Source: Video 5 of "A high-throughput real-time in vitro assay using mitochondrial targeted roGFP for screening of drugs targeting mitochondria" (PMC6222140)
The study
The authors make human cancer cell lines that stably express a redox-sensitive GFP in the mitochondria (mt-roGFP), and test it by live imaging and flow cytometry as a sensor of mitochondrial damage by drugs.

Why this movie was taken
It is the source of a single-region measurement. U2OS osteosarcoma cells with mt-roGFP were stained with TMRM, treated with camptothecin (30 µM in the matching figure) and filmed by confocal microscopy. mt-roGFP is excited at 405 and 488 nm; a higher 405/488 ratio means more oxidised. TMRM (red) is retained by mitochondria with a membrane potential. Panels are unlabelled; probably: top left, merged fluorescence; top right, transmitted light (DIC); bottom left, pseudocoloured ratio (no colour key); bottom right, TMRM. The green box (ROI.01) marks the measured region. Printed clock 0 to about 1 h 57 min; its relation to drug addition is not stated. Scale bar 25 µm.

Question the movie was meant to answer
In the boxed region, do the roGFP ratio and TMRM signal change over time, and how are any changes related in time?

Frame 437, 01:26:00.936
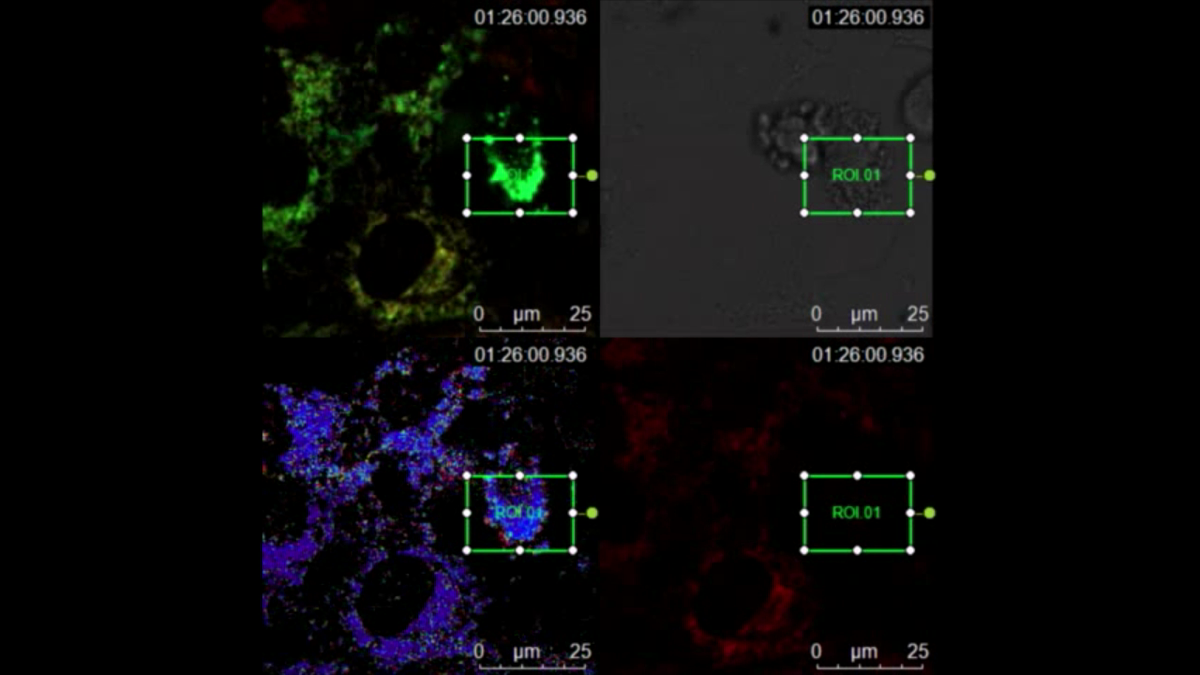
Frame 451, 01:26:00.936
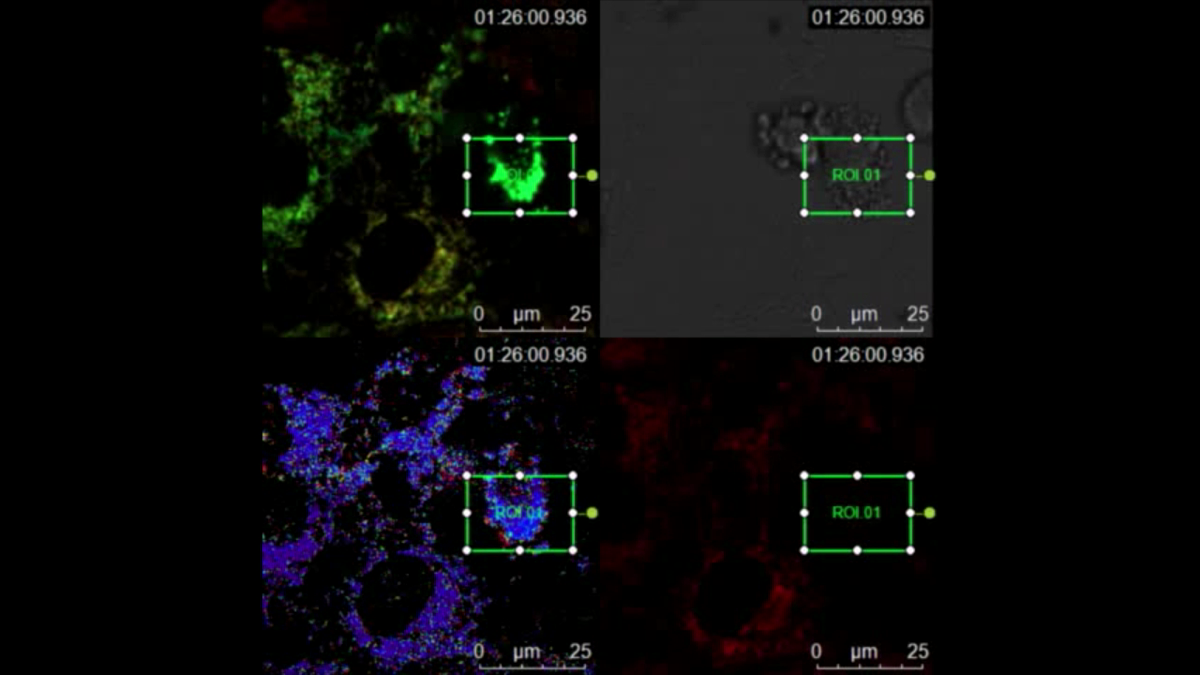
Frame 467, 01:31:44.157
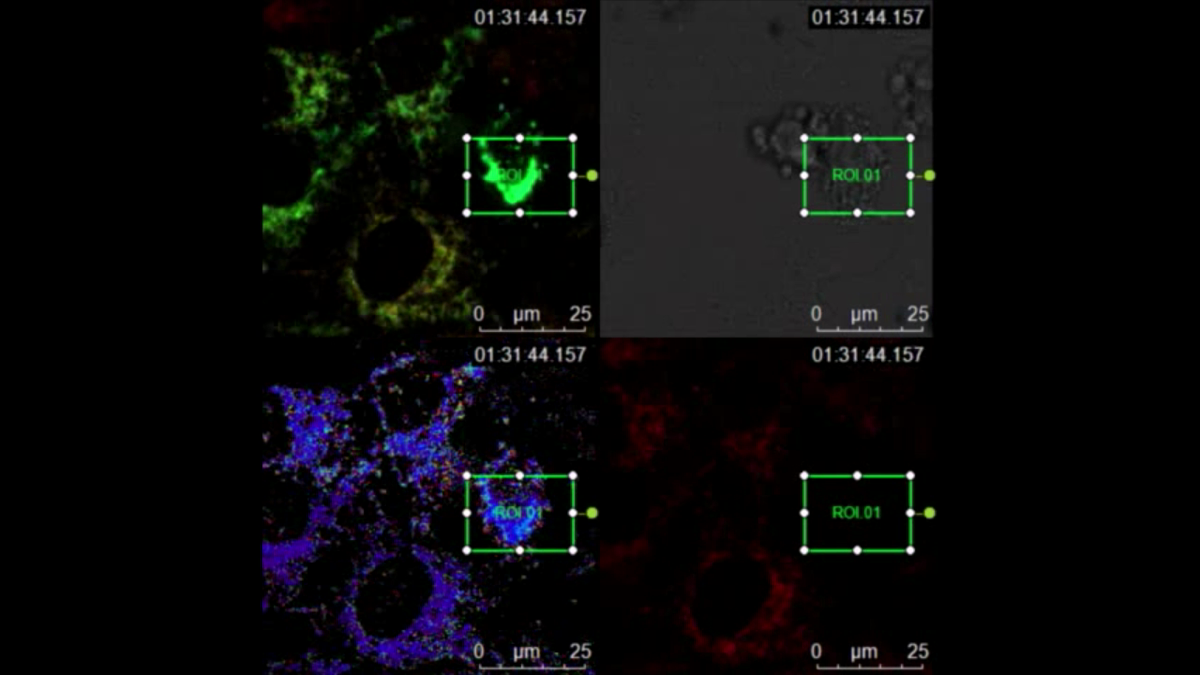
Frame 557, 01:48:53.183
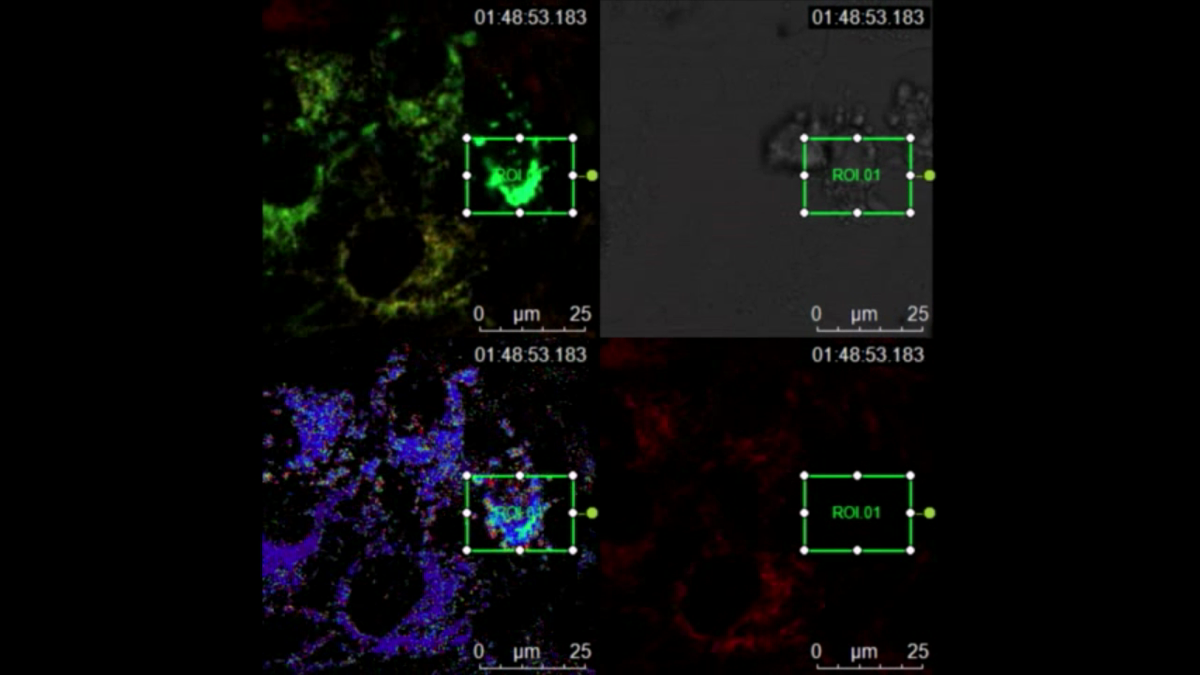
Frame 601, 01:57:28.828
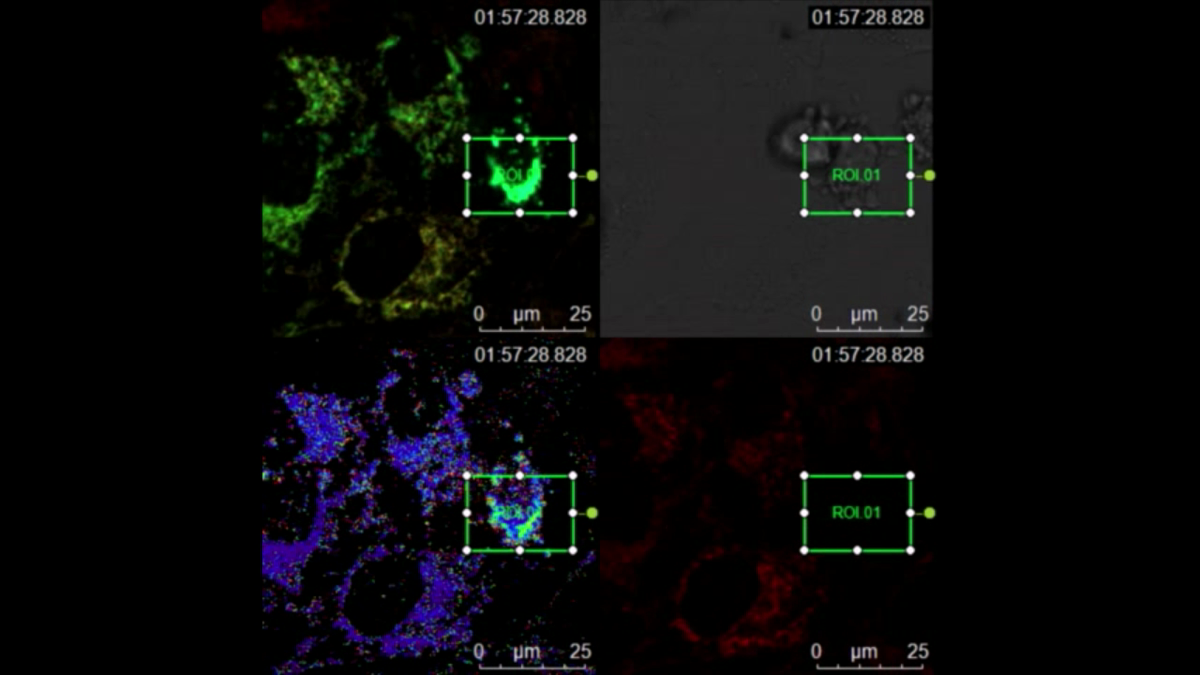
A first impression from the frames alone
Late matrix oxidation grows from one sector of the mitochondrial mass. Frames: from about 106-109 min the most displaced roGFP ratio forms a continuous band in one half of the base and the adjoining lower flank. The band widens through 112 and 117 min, while the other half of the base, reported as equally bright, lags. It stays in the same sector over several time points, unlike the scattered specks seen earlier. Inference: mitochondria in one dying cell may lose antioxidant capacity at different times or as a local front, perhaps because they are no longer connected, or because that side has greater peroxide exposure or lost plasma-membrane integrity first. Saturation of the packed sensor could exaggerate the peak.

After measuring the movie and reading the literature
One-sided oxidation patch tracks display-saturated sensor pixels
In the one dying cell filmed here, mitochondria seem to oxidise first on one side, but that patch sits where the sensor's green signal is at its display maximum and does not show in the measurable pixels beside it, so it is most likely largely a saturation effect on top of a general oxidation.

First, what could not be tested or went against me. The movie gives display values, so clipping of the raw 488 signal is inferred, and no depth stack exists. When right and left clipped pixels of equal 405 brightness are compared, the right ones still show the higher ratio at 4 of 4 late time points. A simple ceiling predicts no difference. The pixels are few and almost all lie at edges, where compressed colour bleeds from the band, so I cannot say which it is. The 405 signal also grew about 10% more on the right (23 of 27 variants above 5%); my earlier claim of equal growth was a choice of starting point and is withdrawn.

In the single boxed cell the mitochondria collapse into a cup after TMRM is lost, and the roGFP ratio climbs. The first reader saw the strongest ratio form a band along one half of the base. The band is there at 4 of 4 last time points. It grows from 109 to about 180 pixels by 114.6 min, then levels off, with its centre fixed. It does not sweep across the mass.

The proposed local oxidation front is not supported. Between 91 and 100% of the patch lies where 488 is at its display maximum, which was the reader's own refuting condition. In such pixels 405 brightness alone accounts for 91% of the variation in ratio hue. The right half was already brighter in 405 twenty minutes before the band. Most telling, the measurable rim just outside the band does not share its colour: hue 202 against about 134-140 in the band, and equal to the left rim, 203. This measure can find oxidation: in Video 3, 49 of 49 oxidised bright patches had oxidised rims. A band that was truly so oxidised should have lit its own edge.

The best reading is a whole-mass oxidation exaggerated on the brighter side by saturation, about 0.70. A real but smaller difference between sides remains possible, about 0.15 for a local change and 0.10 for a fixed one.

The paper plots the rise of this box as one mean (Fig. 4E) and describes a late secondary rise. Since up to half of the bright pixels are at the ceiling, the size of the plotted late rise may also be distorted; that is inference. No other movie opened could test the sector (0 of 4). Waves of permeabilisation within cells are known, so a redox front is plausible, but this movie gives no sound evidence for one. Masking saturated 488 pixels is the practical lesson.

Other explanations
(a) True, somewhat faster or greater oxidation of one half, inside the core: 0.15. For: equal-405 difference and about 10% larger 405 growth on the right. Against: no travel and no matching rim (with positive control). (b) A fixed, modestly more oxidised right side with no front: 0.10. For: right rim displaced by 10-20 hue degrees at 94.6-100.3 and 106 min, though ranges include zero. Against: absent at 103.2 and 108.9-111.8 min. (c) Packing, movement or focus bringing more sensor into the plane on the right: counted mostly within the best explanation; the clipped share of bright pixels rose from 0.41 to about 0.50, although oxidation alone should lower 488. (d) One-sided plasma-membrane rupture or another cause: 0.05; no membrane dye, nothing one-sided seen by eye in transmitted light. Repeated frames do not explain it.

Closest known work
Nearest: PMC6222140, the source (opened): same late ratio rise as a box mean; the sector is the only thing left, and it is most likely artefact. PMC2831829 (opened by passages): outer-membrane permeabilisation in HeLa can run as waves of cytochrome c release; same idea of a front, different event, not matrix redox. PMC4352766 (opened by passages): a minority of mitochondria can permeabilise alone under sub-lethal stress; unequal mitochondria, different readout. PMC11519816 (opened for saturation terms, no match): roGFP imaging in neurons, not relevant to the sector. PMC5520905 (abstract only): single-cell oxygen imaging after cytochrome c release. Upward bias of a ratio when its denominator saturates is established knowledge; two searches found no roGFP paper devoted to it. Nothing established remains as new.

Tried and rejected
Equal 405 growth on the two sides (x1.42, x1.41) was withdrawn: it depended on one starting time point. Growth after frame alignment gave unstable shifts; it showed less growth on the right (x1.10 against x1.31) and is not used either way. A moving front was tested by patch centre and rejected. The toy calculation with a uniform ratio, a thicker side and a ceiling shows only that the look can arise; I chose its parameters. A TMRM column read from the wrong panel was discarded. The repeat search in Videos 3 and 4 lacked resolution and clipped pixels.

